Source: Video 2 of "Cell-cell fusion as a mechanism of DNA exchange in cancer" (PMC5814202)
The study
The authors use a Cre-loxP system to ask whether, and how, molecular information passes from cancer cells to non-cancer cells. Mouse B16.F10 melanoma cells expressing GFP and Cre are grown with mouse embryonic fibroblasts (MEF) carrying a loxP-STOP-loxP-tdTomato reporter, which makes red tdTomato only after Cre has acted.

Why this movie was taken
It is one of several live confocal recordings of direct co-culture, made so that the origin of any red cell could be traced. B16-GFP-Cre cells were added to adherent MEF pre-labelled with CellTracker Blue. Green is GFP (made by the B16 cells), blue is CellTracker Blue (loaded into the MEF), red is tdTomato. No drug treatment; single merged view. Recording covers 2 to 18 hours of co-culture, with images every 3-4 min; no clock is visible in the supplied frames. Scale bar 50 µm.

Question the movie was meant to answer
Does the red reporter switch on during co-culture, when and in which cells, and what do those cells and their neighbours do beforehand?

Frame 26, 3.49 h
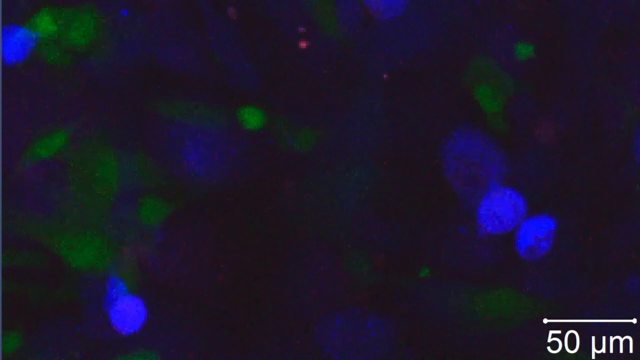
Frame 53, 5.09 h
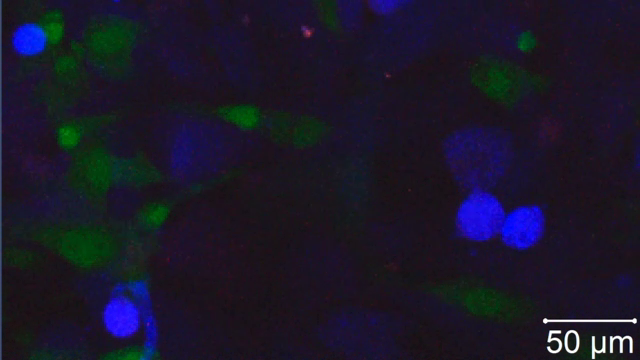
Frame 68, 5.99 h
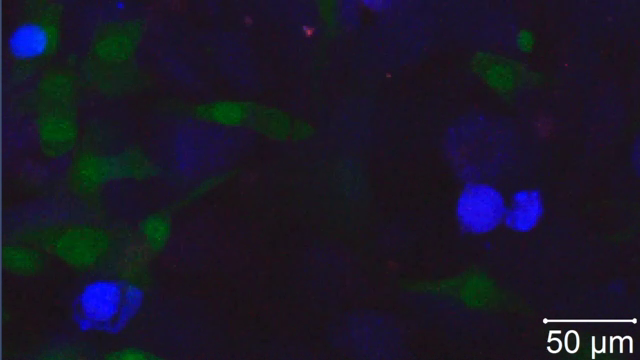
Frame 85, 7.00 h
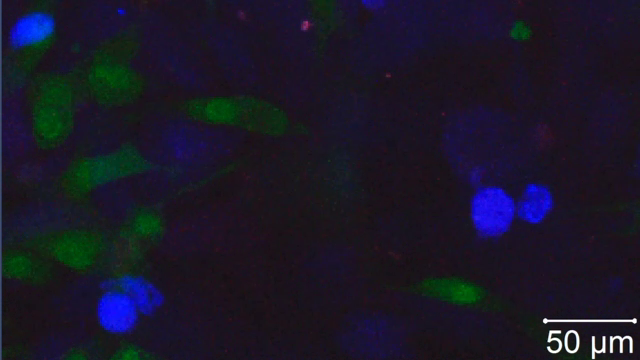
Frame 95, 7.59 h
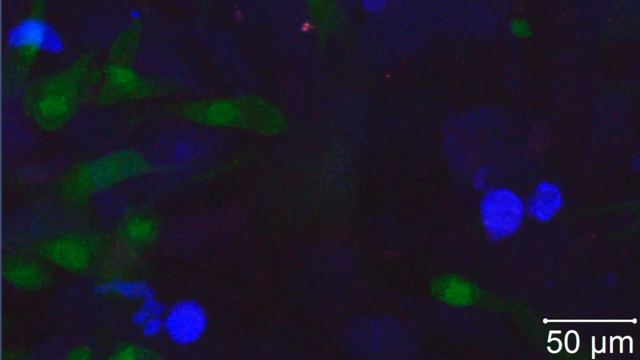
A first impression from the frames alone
Abrupt melanoma-to-fibroblast GFP transfer comes 5-6 h before reporter activation in the same cell. Seen: the melanoma cell loses most of its GFP within about two imaging intervals (2.24-2.36 h) while faint GFP appears across the flat, dye-labelled fibroblast. That fibroblast keeps the GFP and is the only cell that clearly makes tdTomato, from about 7.6-8 h and plainly by 9.43 h. Known: excision, synthesis and maturation should delay the signal by hours. Inference: bulk cytoplasmic mixing, most simply fusion, delivered Cre. Vesicle uptake would not be expected to dim a donor and fill a recipient within minutes. This links a dated donor event to a recipient's later activation.

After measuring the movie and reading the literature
Sudden melanoma–fibroblast fusion precedes red reporter by hours
In one melanoma–fibroblast pair, the melanoma cell's green protein pours into the fibroblast within minutes and that fibroblast turns red about five hours later; this is real, but it is the fusion event the paper itself describes for this video.

What could not be tested comes first. The movie is one merged, compressed view without membrane or nuclear labels, and the paper's movies include no no-Cre or no-contact control. The timing of one event can be shown; the membrane pore, the fate of the donor nucleus and Cre as the passenger are inferred.

A small melanoma cell sits beside a large, thin, dye-labelled fibroblast. Between frames 5 and 7 (2.24-2.36 h) it loses most of its GFP while faint green fills the fibroblast's outline. Integrals mirror one another: donor 42.6 to 18.8 to 16.3 thousand units, recipient 6.3 to 22.2 to 32.1, then a plateau. Gain is about 1.3 times loss, acceptable only as a rough balance. Uninvolved cells show no matching step.

The green fibroblast is followed to the large red cell. Red leaves baseline at 7.0-7.3 h by threshold and 7.8 h by back-extrapolation, 4.7-5.5 h after mixing. The reader's timing holds. 'The only red cell' is uncertain: a second red structure near 13.2-13.7 h is joined to the first at low thresholds but mostly not at the highest.

One result sits awkwardly. A second GFP cell, over a rounded blue fibroblast, loses its signal in the same frames without detectable green gain or later red around it. It suggests that losing a green cell does not by itself colour neighbours, but it is one case with unknown fate, and the coincidence is unexplained.

Of four other movies opened, one shows a dated transfer: in Video 1 a donor falls from 51.7 to 37.4 as a labelled fibroblast rises from 19.2 to 33.5, and the two bodies join. Red follows at 14.4-14.6 h, about 8 h later; my earlier 12.9 h was a background artefact. Videos 3 and 5 begin already green and later redden; Video 4 starts too late. So 2 of 2 dated transfers precede red. Dye flow in the opposite direction was not separable from display crosstalk.

Fusion is the best reading of this event, about 90%. The paper's negative vesicle and transwell tests (Figure 2) support it.

The paper already says so. It describes sudden GFP gain with donor dimming in Video 1 (Figure 3C) and states that fusion in Supplementary Video 2 'happened nearly immediately after initiating video recording'. Spontaneous melanoma-fibroblast fusion was earlier reported in PMC4926360. Only a measured lag in two cells is left.

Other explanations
1) Temporary wide bridge or nanotube without full fusion: predicts the same first hour. Donor body disperses and Video 1 bodies join, but no membrane label decides it here. About 5%.
2) Donor lysis with uptake of released GFP: the gain is confined to one cell outline within minutes and kept. The other GFP cell vanished at the same frames without a detectable gain around it; that contrast is n = 1, and its fate (lysis, drift out of the plane) is unknown. About 3%.
3) Focus or gain change, or an overlying cell: uninvolved cells show no matching step, and the rise covers the flat cell at once. About 1%.
4) Vesicle uptake: would not empty one donor in one step; the paper's vesicle and transwell tests are negative (Figure 2C, F). About 1%.
A common trigger for the two near-simultaneous losses (early light or handling stress) cannot be excluded; it would be a cause of fusion or lysis, not a rival to mixing.

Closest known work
PMC5814202 (source, passages opened): same event and same interpretation; differs in giving no trace or lag for Video 2. PMC4926360 (passages opened), nearest outside paper: spontaneous fusion of human melanoma cells with fibroblasts and monocytes, shown by two dyes, X/Y FISH and live imaging every 60 min of a melanoma-monocyte fusion; no Cre reporter in the passages read and coarser timing. PMC3411834 (not opened, search abstract only): spontaneous prostate cancer-stromal cell fusion. Left as new: only the measured lag in two cells.

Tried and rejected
Reciprocal CellTracker Blue flow: blue falls in the recipient and rises at the donor site in both movies, but ordinary moving green cells show similar opposite changes (dG -12, dR +5.5, dB +4.1), so most is display or codec crosstalk; the remainder is about +4 to +5 and is not claimed. My first fixed-box red trace was contaminated by passing cells. My first Video 1 onset (12.9 h) came from a step in a moving background and was withdrawn; raw and percentile-referenced traces give 14.4-14.6 h. The scan for broad GFP rises did not list the visible Video 1 event among its top frames, so it is not a sensitive fusion counter, and its failure to find other events is not evidence of absence.

